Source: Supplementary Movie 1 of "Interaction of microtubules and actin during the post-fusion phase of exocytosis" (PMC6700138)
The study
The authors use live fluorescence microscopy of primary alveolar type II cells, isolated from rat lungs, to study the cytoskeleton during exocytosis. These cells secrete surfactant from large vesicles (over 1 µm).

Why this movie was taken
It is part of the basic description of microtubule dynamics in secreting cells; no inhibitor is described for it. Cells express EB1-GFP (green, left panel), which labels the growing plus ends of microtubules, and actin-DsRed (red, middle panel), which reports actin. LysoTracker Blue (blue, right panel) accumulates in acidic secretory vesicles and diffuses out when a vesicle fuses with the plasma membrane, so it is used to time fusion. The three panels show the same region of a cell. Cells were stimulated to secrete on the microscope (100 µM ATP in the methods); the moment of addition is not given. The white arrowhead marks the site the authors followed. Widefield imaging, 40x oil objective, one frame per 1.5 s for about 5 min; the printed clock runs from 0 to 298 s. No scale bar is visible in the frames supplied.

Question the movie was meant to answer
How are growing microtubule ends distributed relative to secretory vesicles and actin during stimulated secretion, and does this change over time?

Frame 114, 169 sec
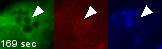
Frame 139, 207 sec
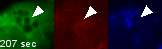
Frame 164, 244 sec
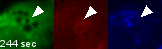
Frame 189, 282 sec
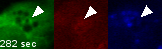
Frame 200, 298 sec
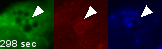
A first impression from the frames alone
EB1 rises beside the one actin-coated vesicle that compresses, and not beside the two that stay open. Frames: after about 213 s the arrowed vesicle's EB1-free void narrows, its actin ring condenses, and EB1 becomes bright on its flanks and stays so. The two coated neighbours that keep their size show no such rise, so a coat alone is not enough. Inference: condensed or contracting actin may capture or stabilise growing microtubule ends, or clear a path for them. Alternative: EB1-rich cytoplasm simply refills the space. No single comet is resolved.

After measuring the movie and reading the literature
EB1 glow fills space as a vesicle shrinks
Beside the one vesicle, of three in one lung cell, that its actin shell squeezes shut, a marker of growing microtubule ends brightens; the authors already report this, and much of it can be explained by ordinary cell fluid moving into the freed space.

Two tests that the capture idea needs are missing: a volume marker imaged with EB1, and a block of contraction. Neither exists in the paper's movies, so the cause is untested.

When a type II cell secretes surfactant, the fused vesicle gains an actin coat that can squeeze it. In this one cell, three neighbouring vesicles lose their blue dye at about 46 s (right), 58 s (middle, arrowed) and 75 s (lower) and gain coats; one of the three collapses. The first reader saw EB1 brighten beside that one and suggested that contracting actin captures growing microtubule ends.

The brightening is real. The EB1-dark hole narrows from 8.3 to 2.2 pixels and the flanks gain about 20 (right) and 30-38 (left) grey levels, while reference areas stay flat. But the flanks start rising near 116 s, not 213 s. On the right the peak keeps its early height and only moves inward. And one of the two open neighbours is not silent: the lower vesicle's left rim rises from 107 to 125 around its fusion and coat formation, then decays, without collapse.

EB1-GFP has a large soluble pool and is excluded from vesicles, so a closing vesicle must be replaced by bright cytoplasm. Predicting the flanks from the shrinking core gave agreement within about 10 levels at every stage. Across 18 versions of this model, a zero to +10 level excess remained just before collapse, and -22 to +3 afterwards. Against my reading, the early excess is never negative, and the late fit is poor, so late enrichment could be hidden. Refill is the best explanation, about 65%, not a proven one.

In Movie 2, CLIP170 fills one of two arrowed sites as its coat closes (core 69 to 113). That final level is only at the 84th percentile of nearby cytoplasm, and the other site shows no lasting rise. This also fits refill.

The paper already makes the observation. Movie 1's legend and Supplementary Fig. 4C report that EB1 increased around the compressing vesicle, in this very cluster; Supplementary Fig. 4F reports EB1 growth along the lower vesicle. The authors tested refill with free GFP in other cells, finding no tubulin-like peaks, but not against EB1 and with individually normalised profiles.

Verdict: a partly accurate account of a reported result, from one compressing vesicle. Compression-specific capture is not supported. What remains is a caution that brightness alone cannot separate convergence of growing ends from refill here.

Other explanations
1. A small, transient real gain of plus ends near the closing coat, on top of refill (about 28% as an important part). For: 0 to +10 excess at 200-218 s; high-pass fluctuations rise left 1.11 to 2.02, right 1.52 to 1.96, references flat; paper's tubulin data. Against: size depends on baseline (right flank only 0 to +3 with the later one); moving edges raise fluctuations too, and the core rises equally (0.87 to 1.97).
2. Contraction itself captures or stabilises microtubule ends (about 5%). For: coincidence in 1 of 1 compressing vesicle. Against: onset with first narrowing, no clear late excess, and a rim rise at 1 of 2 open vesicles. The needed test (blocking contraction) cannot be run here.
3. Chance position of a microtubule or bundle: likely for the lower vesicle's rim, where a bright streak enters from the perinuclear area and the authors' kymograph reads one growing microtubule.
4. Local movement: the vesicle above M shifts into the gap (green 87 to 69, blue 132 to 88), which also breaks the model late. Global focus change is unlikely since references are flat. Share not measured.

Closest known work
Nearest, opened: PMC6700138 (the source). Same movie and same claim. Left as new: only the explicit open-versus-compressing comparison, the corrected timing and the refill estimate, which are checks and not a new phenomenon.
PMC7043892 (opened, passages): EB1/EBP-2 accumulates with a closing actin ring at C. elegans skin wounds; a wound rather than a vesicle, EB1 preceding actin.
PMC4359923 (opened, term search only): by abstract, myosin II contraction of these coats; no match for 'microtubul' or 'EB1'.
PMC7348895 (opened, passages): review of actin and myosin in exocytosis; microtubules appear as transport tracks.
PMC6398982, PMC5341938 (not opened; abstracts): plus ends and RhoA in cytokinesis; EB1 and gamma-actin.

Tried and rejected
Void tracking: M's centre jumped into the lower vesicle late; fixed boxes used. First refill model with one smooth cytoplasm: 8-10 level misfit and runaway height; replaced by a pixelwise model, whose late fit proved sensitive to settings. Blue as a volume marker: rises at the right flank (56 to 72) but may hold organelle signal. Green-blue noise correlation 0.10: bleed-through not settled. Comets: not resolved here; visible in Movie 2 (fluctuation 7.7 against 3.4 in nucleus). Movie 2 upper arrow: core 106, 113, 105, 109, 129, 111, 106; no lasting rise. One script failed and was rerun.

